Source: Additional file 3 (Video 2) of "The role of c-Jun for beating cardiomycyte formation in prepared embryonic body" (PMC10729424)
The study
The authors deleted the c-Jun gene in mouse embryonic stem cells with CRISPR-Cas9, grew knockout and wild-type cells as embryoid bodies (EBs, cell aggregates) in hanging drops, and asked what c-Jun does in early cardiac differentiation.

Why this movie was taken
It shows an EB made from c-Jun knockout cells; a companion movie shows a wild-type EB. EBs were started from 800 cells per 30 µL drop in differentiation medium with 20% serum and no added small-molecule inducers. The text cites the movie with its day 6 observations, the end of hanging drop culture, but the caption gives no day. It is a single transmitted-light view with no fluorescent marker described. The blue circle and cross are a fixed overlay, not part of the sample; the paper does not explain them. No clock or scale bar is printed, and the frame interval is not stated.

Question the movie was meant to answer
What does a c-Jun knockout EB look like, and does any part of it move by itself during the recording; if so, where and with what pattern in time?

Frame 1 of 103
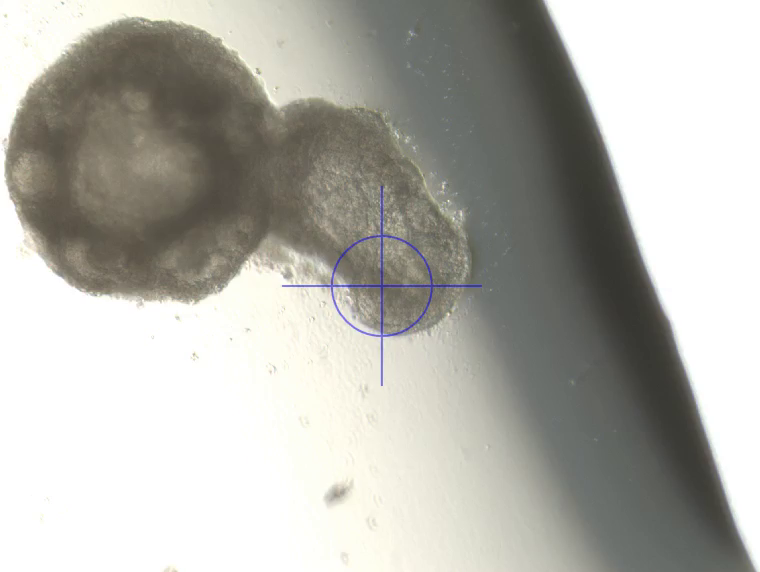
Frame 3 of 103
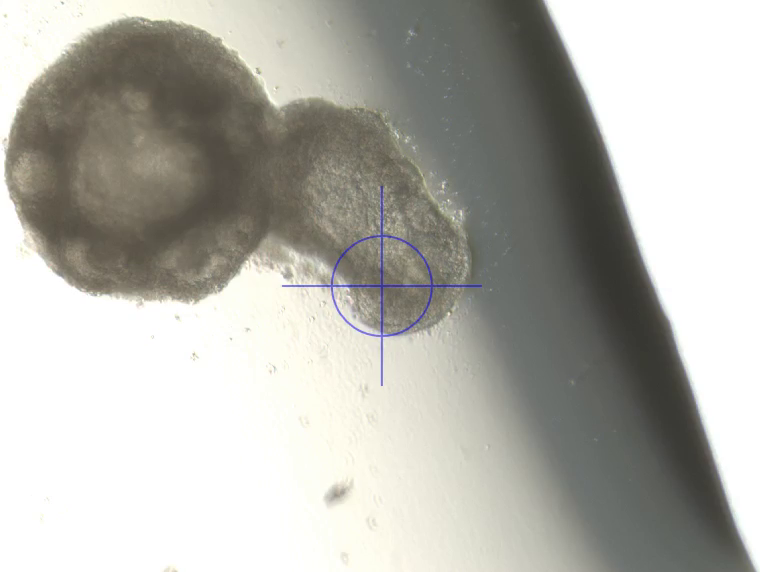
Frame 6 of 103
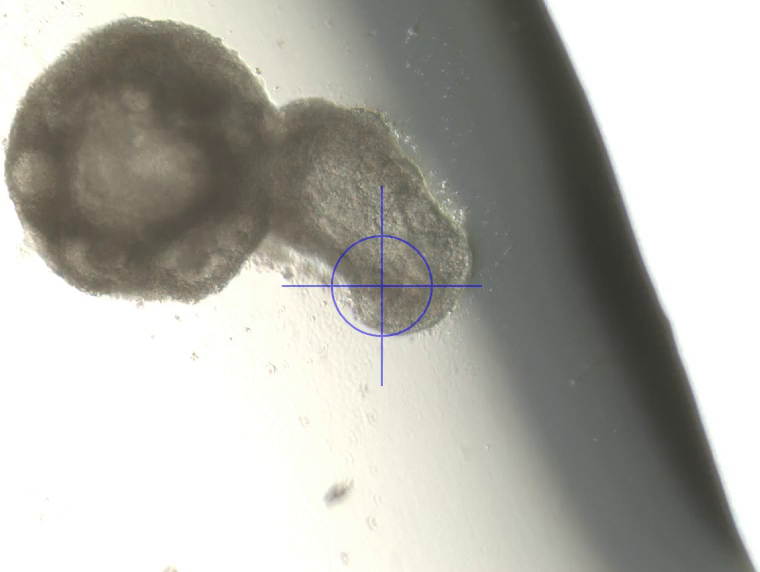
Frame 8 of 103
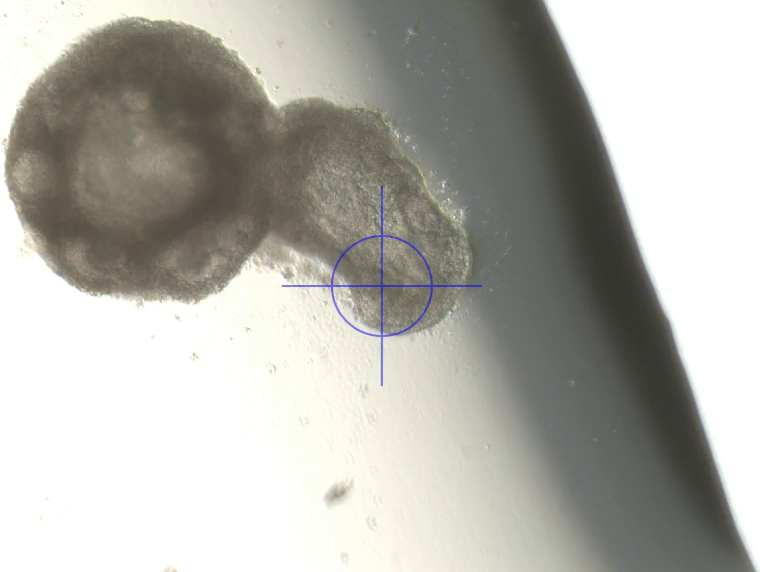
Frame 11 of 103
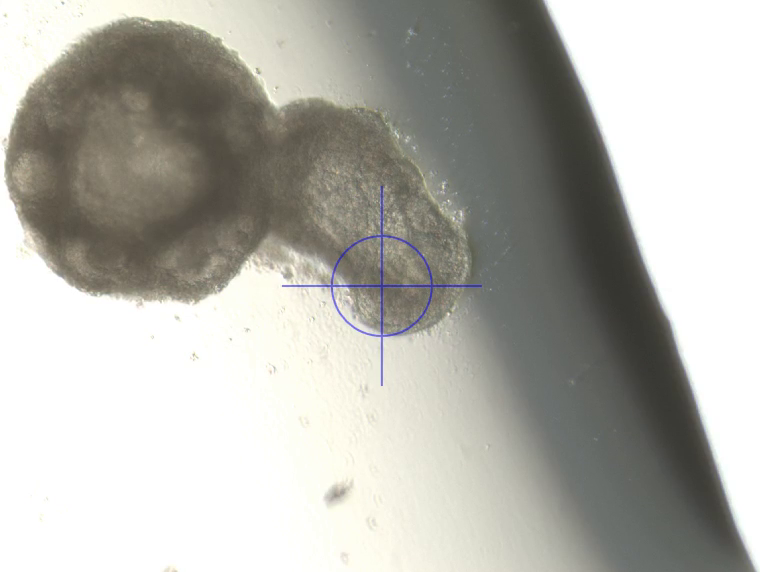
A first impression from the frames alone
A c-Jun knockout embryoid body beats spontaneously without added inducers. Seen: the smaller lobe repeats the same fast stroke, slower return and pause. Ten starts were noted, at frames 10, 19, 29, 39, 49, 58, 68, 77, 87 and 97, plus the recovery from an earlier stroke at the opening. The kymograph shows repeating steps at the concave flank of the tip while the overlay and background stay fixed. Known: in mouse EBs such local rhythmic twitching usually comes from early cardiomyocytes. Inference: c-Jun is not needed for cells to reach a spontaneously beating state. Because the companion wild-type EB noted earlier shows no such internal rhythm, c-Jun may even delay or restrain this step. One EB cannot separate a genotype effect from normal variation between EBs.

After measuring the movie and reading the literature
Mouse embryoid body lacking c-Jun beats, as reported
A clump of mouse stem cells lacking the gene c-Jun grows a side bulge that beats regularly, most likely as early heart muscle, while the one filmed normal clump shows no such beat, and the source paper already reports and plots this.

The finding is real but fully in the source paper. Three tests the wider claim needs cannot be run here: rescue by c-Jun re-expression, blind repeat counts, and staining of the filmed bulge.

The smaller lobe of this one knockout embryoid body makes ten strokes, at exactly the ten starts the reader listed, 9-10 frames apart. Each rises in one or two frames and returns over about six. At the beat period the lobe stands out 4.8-fold over neighbouring periods; debris and two background regions do not (1.0), and the large sphere only weakly (1.7). Three details go against the reader. Motion is spread over most of the lobe rather than concentrated at its tip, rest is incomplete, and specks beside the lobe are not fixed.

Periodic motion recurs in all three other movies with knockout cells, with 6, 11 and 12 cycles. In the pure mCherry-labelled knockout the rhythm is irregular and reaches the far rim, so locality is not shown there. The single wild-type movie shows no embryoid-body-specific rhythm in frames 6-73. Artificial beats are found there in 13 of 25 tiles at 0.1 px and 23 of 25 at 0.2 px, against 0 of 25 without them. Slow peaks at 18-24 frames occur equally in empty background. The last 21 frames are too short to test, since the same test mostly misses known beats in such a window. A very weak or rare wild-type twitch is not excluded.

The best explanation is early cardiomyocytes contracting in the bulge. The movie shows contraction, not cell type. The paper supplies raised cardiac transcripts and more troponin T cells at day 6, and sarcomeres at day 9. So beating without c-Jun is shown in this line. That c-Jun restrains beating cannot come from four movies against one; it rests on the paper's counts of about 70% against 0% beating bodies at day 6 and its mixing series. Two clones are said to agree, but I could read only that caption, not see the pictures. One parental line, no rescue and contrary P19 data leave doubt. Mechanism was not tested by anything here.

Nothing in the finding is new. This movie's caption says the bulge rhythmically beats, and Figs 1, 2 and 4 plot the argument. The nearest independent paper, in human cells and published earlier, found more troponin-positive cells after c-JUN knockout and fewer after overexpression. Only beat timing per movie is unreported, and without a clock it has little meaning.

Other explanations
(1) Stage, focus or compression artefact: under 1%; debris and two far background regions have beat ratio 1.0 against 4.8 in the lobe. (2) Passive motion from fluid flow: about 2%; against it, sharp motion within the tissue and quiet far background; for it, specks near the lobe move, once in step with a stroke, more simply read as the lobe pushing fluid (inference). (3) Skeletal or smooth muscle, or other non-cardiac contraction: about 2-3%; day 6 cardiac markers argue against, but this EB was not stained. (4) EB-to-EB variation: 4 versus 1 movies cannot exclude it; the paper's population counts argue against (Figs 1D, 1E, 4D). (5) Wild type also beats but is missed: possible at low amplitude. Injected 10-frame beats are found in 13 of 25 tiles at 0.1 px, 23 of 25 at 0.2 px and 24 of 25 at 0.5 px; without injection, 0 of 25. One tile stays blind even at 0.8 px, and a deep, rare or sub-0.1 px twitch is not excluded. (6) Line, clone or off-target effect: about 15-20%; two clones lower it, lack of rescue leaves it open.

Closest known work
PMC10729424 (source, opened): same movie, same claim; nothing of the finding is left as new. Nearest independent paper, PMC10442936 (opened), August 2023, before the source: c-JUN knockout human ESCs give about 95% versus about 74% TNNT2+ cells at day 15, contractions 'appeared to be increased', JNK inhibitor has the same direction, c-JUN overexpression inhibits. Differs: human, day 15 differentiation, mechanism by chromatin; the source adds mouse EBs and earlier onset. PMC3578783 (opened in passages): Jun-null mouse embryos die at E12.5-14.5 with persistent truncus arteriosus, so a heart forms without Jun (inference). PMC4399227 (opened in passages): hanging-drop mouse EBs beat, scored days 8-10; same assay, different gene. P19 dominant-negative c-Jun (Eriksson et al.): read only as cited; opposite sign.

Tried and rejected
Duplicate frames: no exact ones. Whole-image jitter: excluded by debris. Disturbances at 71 and 101: not beats; the tip-only detector wrongly chose 71 instead of 68. Tip phase correlation gave only 0.1-0.2 px, probably pinned by overlay lines (inference); beat-locked intensity used instead.
Wild type: my first sensitivity claim (0.1 px is detected) came from one patch; across 25 tiles it holds in only 13 and is corrected. A wider search (lags 4-25) gave values of 0.48-0.70 in all tiles, which looked like rhythm; requiring a true local peak left peaks up to 0.64 at lags 18-24 in EB tiles, but background tiles without EB reach 0.65 at lags 20-24, so this is slow drift and not specific to the EB. Periods above about 18 frames are therefore not well tested. Wild-type frames 76-96: values 0.23-0.51 in EB, 0.39-0.48 in background, shared by opposite edges; called jitter or shared disturbance, but the window is too short to test for beating.
Pure mCherry+ KO movie: beat-period signal also at the right rim (ratio 3.9) and body (3.0), and intervals are irregular (10-17), so locality to the bulge is not shown there. 9/1 body ratio 2.7, likewise. Rates across genotypes: not compared, no clock.

